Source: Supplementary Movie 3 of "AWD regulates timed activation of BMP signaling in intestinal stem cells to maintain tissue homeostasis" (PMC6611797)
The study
The authors examine how the BMP type I receptor Thickveins (Tkv) is controlled in intestinal stem cells (ISCs) of adult female flies, at rest and after oral infection with the bacterium Ecc15. One factor they test is AWD, a nucleoside diphosphate kinase, which they overexpress or knock down.

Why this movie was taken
It is one of a set of live recordings comparing wild-type ISCs with ISCs in which AWD levels are altered, with or without infection. Here the flies are uninfected, and their ISCs co-expressed extra awd and Tkv-GFP for 7 days, using a driver restricted to ISCs. Green is Tkv-GFP, the tagged receptor; red is LysoTracker, which stains lysosomes and is not restricted to ISCs. The dissected intestine was imaged ex vivo by confocal microscopy with a 40x objective, every 30 s for about 30 min. Single panel; the printed clock is minutes:seconds. No scale is given.

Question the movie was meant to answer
How is Tkv-GFP distributed in awd-overexpressing ISCs without infection, how does this change over time, and how does it relate to lysosomes?

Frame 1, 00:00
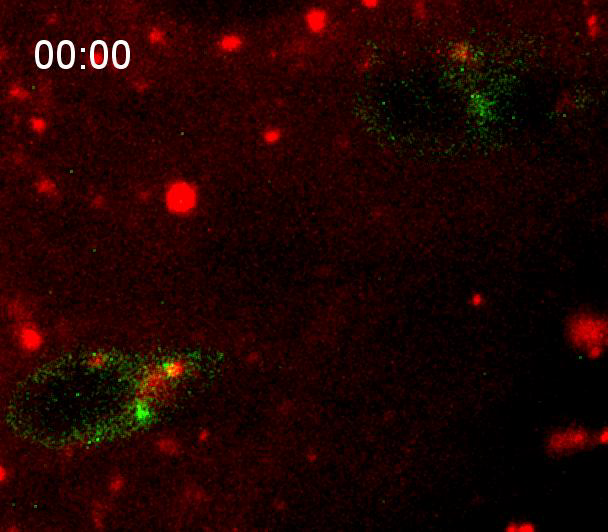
The two cells carrying Tkv-GFP are intestinal stem cells (ISCs) or small ISC groups in the adult midgut. The unlabelled tissue around them is probably mostly large enterocytes, whose acidic compartments account for the LysoTracker bodies outside the GFP cells. Tkv is a BMP type I receptor: at the membrane it binds ligands such as Dpp and, with a type II receptor, phosphorylates Mad. Endocytosis then sends receptors back to the surface or on to lysosomes for degradation, so trafficking helps set how responsive the cell is. In other fly tissues AWD promotes receptor internalization together with dynamin, probably by supplying GTP, and Notch also needs it to move beyond Rab5 early endosomes (PMC3937027). The experiment asks whether extra AWD is enough to move Tkv inward without infection.

After seven days of overexpression, Tkv is already unevenly distributed. In the lower ISC, weak receptor signal traces the thin rim around a dark oval, presumably the nucleus, without a sharp surface line; in so thin a layer, surface and cytoplasmic receptor cannot be separated. The receptor concentrates in two patches in the thicker cytoplasm beside the nucleus: one partly overlaps a lysosome, the other has little LysoTracker and could be endosomal or newly made receptor in the Golgi. The dimmer upper cell also gathers Tkv beside its nucleus, and some of it overlaps a small acidic body at one side. A single frame cannot show which way the receptor is travelling.

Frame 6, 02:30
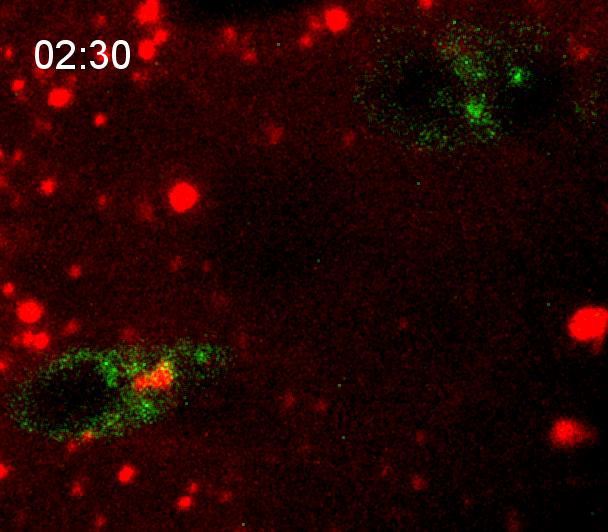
Over these two and a half minutes the ISCs hold Tkv in a stable internal arrangement rather than clearing it. In the lower ISC, the LysoTracker-poor receptor patch beside the nucleus loosens from a compact spot into a broader cluster but stays next to the lysosomes without merging with them. Another part of the receptor overlaps the lysosome group in every frame, at about three to five times the cell's typical Tkv signal, although the thicker cytoplasm there contributes. This fits an endosomal pool lying on or against acidic compartments, though steady entry and exit could look the same.

The extra Tkv spots near the nucleus and in the tapered end, and the brighter lysosome cluster, appear in the last 30 s. Lysosomes change across the whole tissue in that same step, so a focal shift is the likelier cause than a burst of internalization or acidification.

The upper "cell" now looks more like two adjoining cells: Tkv lies between two dark ovals, probably nuclei, with faint signal beyond the second. At one end of this Tkv, receptor overlaps a small acidic body clearly until 02:00 and more weakly after the shift.

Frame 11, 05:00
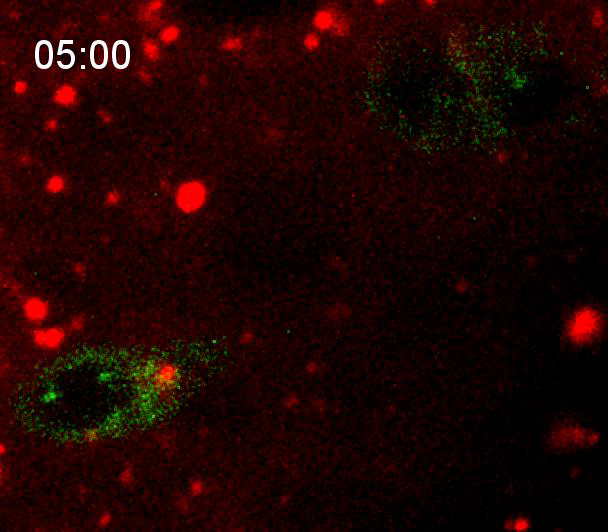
The lower ISC keeps a stable Tkv pool in close contact with its lysosomes. From 02:30 to 04:30, receptor signal overlaps the acidic cluster beside the nucleus in every frame. Some Tkv probably sits in or on late endosomes or lysosomes, or in vesicles pressed against them. Because acid dims GFP, receptor already delivered inside may be undercounted. A second, smaller acidic body lies against the thin Tkv rim along the nuclear flank, carrying little more receptor than the rim itself; it could belong to the ISC or a neighbour. The Tkv spot at the nuclear edge brightens and fades between frames, showing no steady transfer into the main cluster.

In the upper pair, the compact Tkv patch between the nuclei becomes more diffuse after 03:00, while the spot beside the second nucleus persists to 04:30. Tkv at one end of the pair still overlaps its faint acidic body.

At 05:00 the lower lysosome cluster shrinks, Tkv spots appear against the nuclear region, and the upper spots dim. Lysosomes across the tissue change in the same step, undoing the change at 02:30, so this is probably another focal shift, with the new spots likely perinuclear vesicles, rather than degradation or nuclear entry.

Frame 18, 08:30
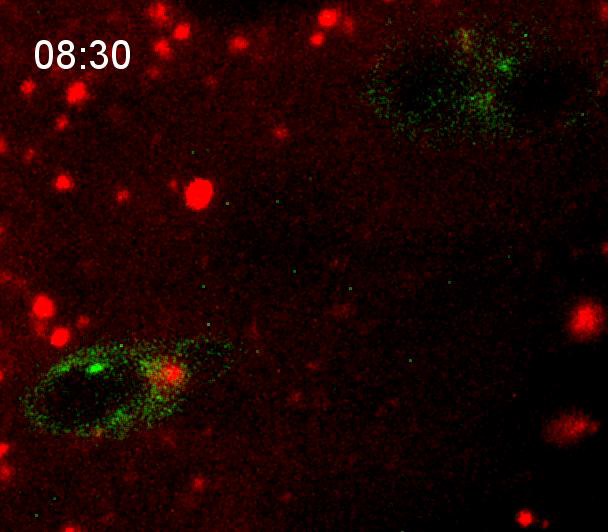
The lower ISC appears to hold two kinds of internal Tkv: a stationary pool at its lysosomes and mobile carriers elsewhere. Tkv surrounds and partly overlaps the acidic cluster beside the nucleus throughout, while the cluster's size fluctuates without a trend. In the thin cytoplasm along the nucleus, bright Tkv spots without LysoTracker keep changing place: several along one side at 05:30, one bright spot nearer the lysosomes at 06:00, spots toward the blunt end by 07:00–07:30, almost none at 08:00, then an intense one at 08:30. No tissue-wide change in lysosomes accompanies these steps, so endosomes or secretory carriers are probably moving in and out of the optical section; 30 s sampling cannot link them or show delivery to lysosomes. The second acidic body along the nuclear flank stays beside the Tkv rim and weakens.

In the upper pair, Tkv between the nuclei gathers again into a compact spot and a looser patch by 08:00–08:30. Most of it lies apart from the faint acidic body at one side, but some receptor overlaps that body, most clearly at 08:30. Net receptor loss is not evident.

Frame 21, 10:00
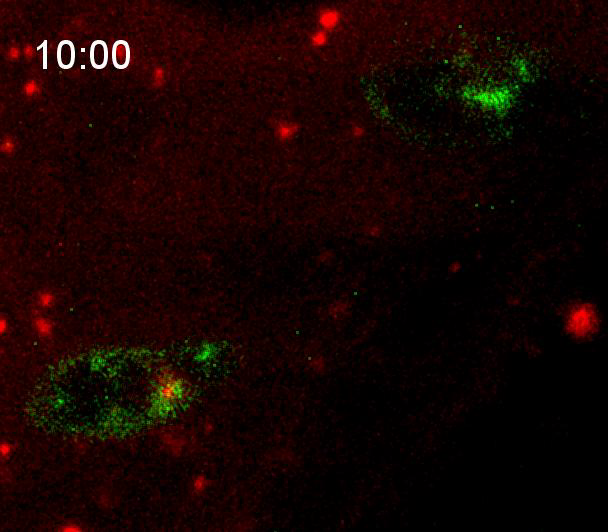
The lower ISC keeps rearranging its Tkv carriers around a lasting lysosome-associated pool. The intense LysoTracker-negative spot beside the nucleus at 08:30 is gone by 09:00, while lysosomes in the surrounding tissue hold still, so this carrier probably moved out of the section or dispersed. Through 09:30 the acidic cluster changes shape with Tkv overlapping and bordering it, as expected if small endosomes and lysosomes jostle, touch or perhaps fuse there. Delivery into the lumen is not resolved.

The step to 10:00 is different: the largest lysosome outside the ISCs and many others vanish together, while total Tkv signal in the upper pair rises by about half, so the optical plane has probably shifted. The smaller acidic cluster, the spot in the tapered end and the strong Tkv patch between the upper nuclei therefore need not be new. The upper patch, largely free of LysoTracker, suggests a sizeable endosomal or Golgi pool at another depth. The acidic body that overlapped upper Tkv until 09:30 is almost lost at this plane, as is the outline of the pair's second cell.

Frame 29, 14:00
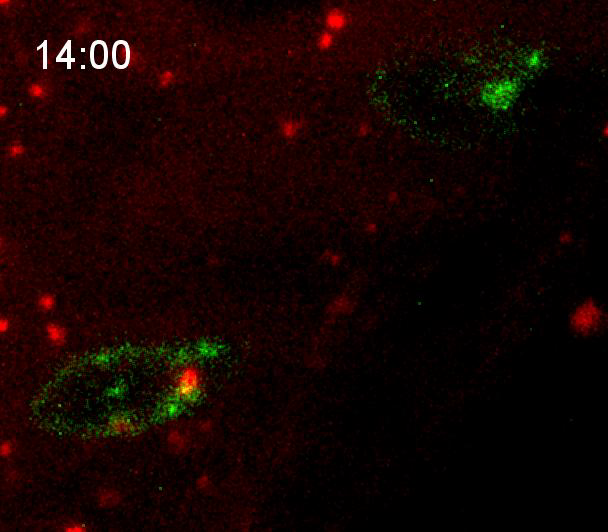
The lower ISC's Tkv pool and its main lysosome meet closely and then partly separate. Lysosomes elsewhere mostly hold position, so refocusing explains this less well than it did the step to 10:00. Tkv overlaps the lysosome strongly at 11:30–12:00, at six to eight times the cell's typical signal. By 13:30 the acidic body is largely Tkv-poor, with receptor along its flank, and at 14:00 they overlap again at one end. This suggests endosomes repeatedly docking or partly fusing with a lysosome; acid quenching of delivered GFP could also produce the Tkv-poor phase, but these frames cannot separate the two.

From 12:00 a weaker acidic body again lies alongside the nucleus, near where one lay until about 08:30, now with Tkv on it; receptor–lysosome contact is not confined to one site. Brief Tkv spots over the nuclear region are probably vesicles above or below the nucleus. Another Tkv cluster gathers in the tapered end from about 13:00, without LysoTracker.

In the upper pair, the Tkv patch rounds up and persists without LysoTracker. Fly Golgi are usually separate small stacks rather than one ribbon (shown in cultured cells, PMC3044168), so clustered endosomes now seem somewhat likelier, though unproven.

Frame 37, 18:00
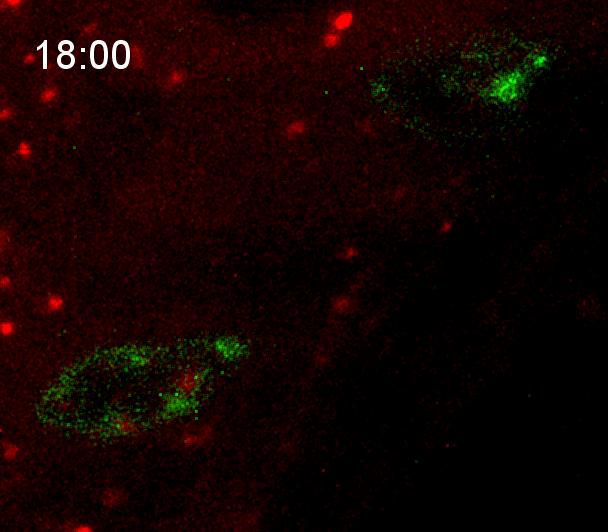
The lower ISC keeps its internal Tkv pool while the lysosome it adjoins flickers and then loses signal. They remain in contact from 14:00 to 16:00, with Tkv overlapping one end of the lysosome or capping its flank. LysoTracker dips at 16:30, recovers almost fully at 17:00, then falls at 17:30 and is weak by 18:00, while the receptor patch persists beside it. The two therefore behave as separate, touching compartments, probably endosomes against a lysosome, rather than one shared body. Recovery within 30 s suggests that the dip, at least, came from the lysosome moving through the section; the later fall could be departure or loss of acidity. The ISC's second, weaker acidic body is still there at 18:00. Tkv does not brighten as the acid signal falls, but a lysosome that had simply left the section would reveal no quenched receptor anyway.

The Tkv spot in the tapered end persists and ends slightly farther out, perhaps as a moving endosome cluster. In the upper pair, a second Tkv spot appears beside the main patch at 15:30–16:30 and disperses. Bright lysosomes travel in from outside the pair at 14:30–16:00, and a small one touches the patch's edge at 16:30–17:00, then is gone by 17:30; the patch keeps its brightness, so this looks like a brief encounter without visible bulk transfer.

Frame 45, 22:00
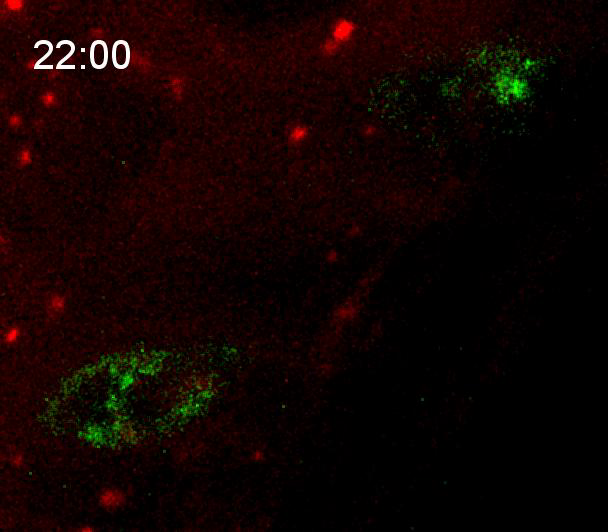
The lower ISC redistributes its internal Tkv while its visible total falls modestly, to about a sixth below the 10:00–16:00 level. The cluster in the tapered end persists to 18:30, then is gone by 19:30 and does not return. Meanwhile, receptor spots spread inward from one side of the dark nuclear region and form an irregular band across it by 21:00; the band weakens at 21:30 and is back at 22:00, ending in a bright patch beside the second, weaker acidic body. Most nearby lysosomes stay in view, so carrier movement probably contributes, but a small tilt or depth change that brings cytoplasm over or under the nucleus into the section remains plausible. A fold in the nucleus or a boundary between two cells is also possible; nothing here shows mitosis.

The main lysosome is barely detectable from 19:00, while the Tkv patch beside it persists without brightening. This again shows that receptor pool and lysosome are separable, but not whether the lysosome held quenched receptor.

In the upper pair, the Tkv patch loosens around 19:30–20:00 and is compact again by 21:30, consistent with a lasting, internally mobile endosome cluster. Only faint LysoTracker appears at its edge, around 18:30–20:00.

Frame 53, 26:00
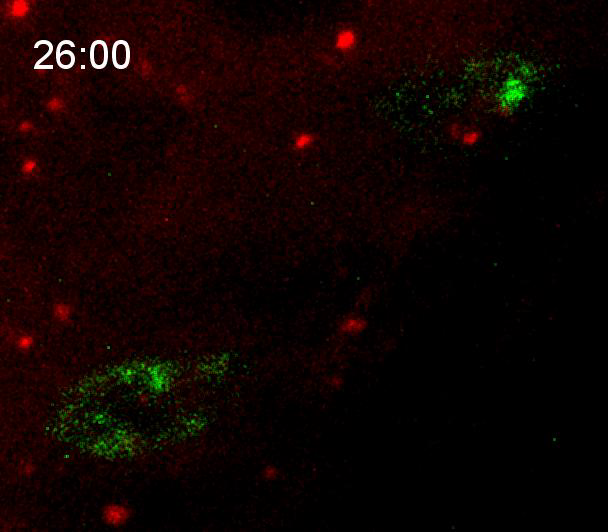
The lower ISC clears the Tkv band from across its dark nuclear region: the band breaks up from 22:30, leaves one spot at 24:00 and is gone by 24:30. Such a short life weakens the case for a nuclear fold or cell boundary and favours carriers passing above or below the nucleus. A Tkv patch then gathers in the cytoplasm along one flank from 24:00 and persists, with little LysoTracker. The weak acidic body still adjoins Tkv at the opposite flank. Signal also returns to the tapered end, so that pool was not permanently lost.

Around the upper pair, a bright acidic body appears outside the Tkv patch at 23:30 and fades by 25:30. Another appears near the faint cytoplasm at 25:00, brightens by 25:30 and stays. Weak LysoTracker lies at the patch's edge in most frames from 22:30, touching it on and off through 26:00. Because other lysosomes persist, local movement is plausible, though ownership by the ISCs is uncertain. The Tkv patch remains compact and bright, with edge contact but no visible bulk transfer into lysosomes.

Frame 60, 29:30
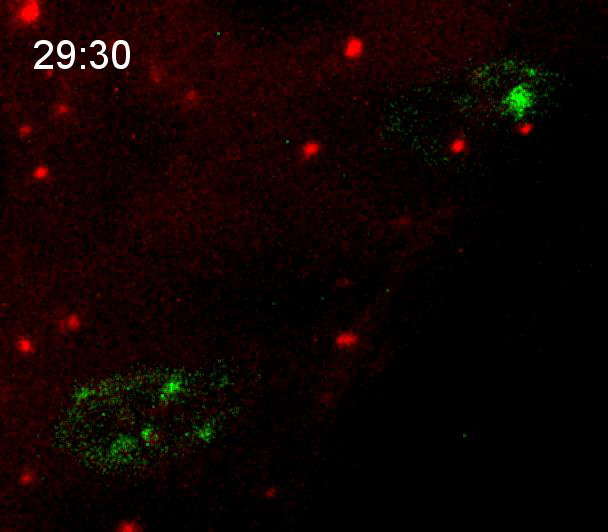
The lower ISC ends the recording still sorting Tkv among changing internal compartments. Its flank patch condenses at 26:30–27:00, then shrinks to a small spot by 29:00. Another spot persists near the blunt end from 28:00, and one shows beyond the tapered end at 28:30–29:00. Surrounding lysosomes hold, so carriers probably cluster, disperse or leave the section. Faint acidic signal borders different Tkv patches, and at 29:30 it sits against a compact spot, suggesting brief docking. The cell's total Tkv signal is now about a quarter below its 10:00–16:00 level, which could be bleaching or drift as much as degradation.

In the upper pair, weak LysoTracker at the patch's edge resolves into a distinct lysosome by 27:30 and is strong by 29:00, lying just beyond the receptor while the patch stays bright. The lysosome near the faint cytoplasm also persists. This strengthens the case for lysosome approach or acidification beside a separate Tkv pool, but not for bulk delivery.

Over 30 min without infection, the ISCs hold conspicuous Tkv patches above a weak distributed signal, with partial lysosomal contact. Thin cytoplasm could hide some surface receptor. The paper's uninfected wild-type recording also shows perinuclear Tkv spots, so their presence alone is not evidence of AWD action.

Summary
Intestinal stem cells (ISCs) probably adjust their BMP responsiveness partly by trafficking Tkv between the surface, endosomes and lysosomes. Here, after seven days of extra AWD, Tkv already forms bright perinuclear patches at 00:00, above a weaker signal spread through the thin rim of each cell.

The lower ISC keeps one Tkv pool against its lysosomes, overlapping them from 00:00, most strongly at 11:30–12:00, then largely separating at 13:30 and touching again at 14:00. The main lysosome's signal dips at 16:30, recovers at 17:00, falls from 17:30 and is barely detectable from 19:00, while Tkv persists beside it. Other Tkv spots shift between frames, probably as vesicles moving through the optical section. They form a band across the nuclear region at 21:00–22:00 that breaks up from 22:30 and is gone by 24:30, and Tkv ends in several patches at 29:30.

In the upper pair, some Tkv overlaps a small acidic body until 09:30. After the step to 10:00 a strong patch persists, loosening and regathering, mostly free of LysoTracker. Lysosomes touch its edge at 16:30–17:00 and again late, with a distinct one there from 27:30. The steps at 02:30, 05:00 and 10:00 are tissue-wide and probably focal. From 10:00–16:00 to the end, visible Tkv falls by about a quarter in the lower ISC; in the upper pair it also falls while the patch holds steady. Bleaching or drift could explain this.

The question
The movie answers this partly. In uninfected, awd-overexpressing ISCs, Tkv-GFP forms conspicuous internal patches, but these hold only about a fifth of the lower ISC's signal; most is weak and distributed, without a sharp surface line (00:00, 14:00, 29:30). Spots rearrange within 30 s to minutes, while the overall pattern lasts. Lysosomal association is partial and changes: clear overlap in the lower ISC early (00:00, 05:00, 12:00, 14:00), little later (22:00, 29:30); in the upper pair, overlap at one acidic body until 09:30, then separation or edge contact. Tkv signal on bright lysosomes outside the ISCs is near background, so bleed-through does not explain the overlap.

In the paper's uninfected wild-type recording, Tkv is mostly diffuse, with a lasting perinuclear spot in each of the two main cells and no overlap of these spots with LysoTracker. The clearer difference here is several shifting patches and early lysosomal contact in one cell. With one recording per condition and different depths, this is suggestive, not proof of an AWD effect.

The movie does not resolve internalization itself, delivery into lysosomes or degradation. Acid quenching, focal drift and possible LysoTracker fading could all hide overlap, and few cells are visible.

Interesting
1. The upper pair holds a lasting, LysoTracker-poor Tkv patch (10:00–29:30) whose total signal stays nearly constant as the surrounding Tkv dims and lysosomes come and go at its edge. It could be signalling or recycling endosomes, or receptor held in the Golgi. I am confident it persists, but not of its identity. Rab5, Rab7, Rab11 and Golgi markers would identify it. pMad staining, with and without blocked endocytosis, would test whether internal Tkv signals.

2. The lower ISC's Tkv pool outlasts the LysoTracker signal beside it (17:30–22:00), without brightening. This suggests separate, touching compartments, with moderate confidence; the recovery at 17:00 hints that the lysosome moves in and out of focus. Fast z-stacks with Lamp1 and an acid-stable Tkv tag would separate lysosome movement, deacidification and delivery.

3. Tkv spots gather across the lower nuclear region and disperse within minutes (about 19:30–24:30). They may be vesicles travelling over or under the nucleus. Movement is likely, but the route is uncertain. Volumetric imaging with a nuclear marker, then microtubule depolymerization, would test this.

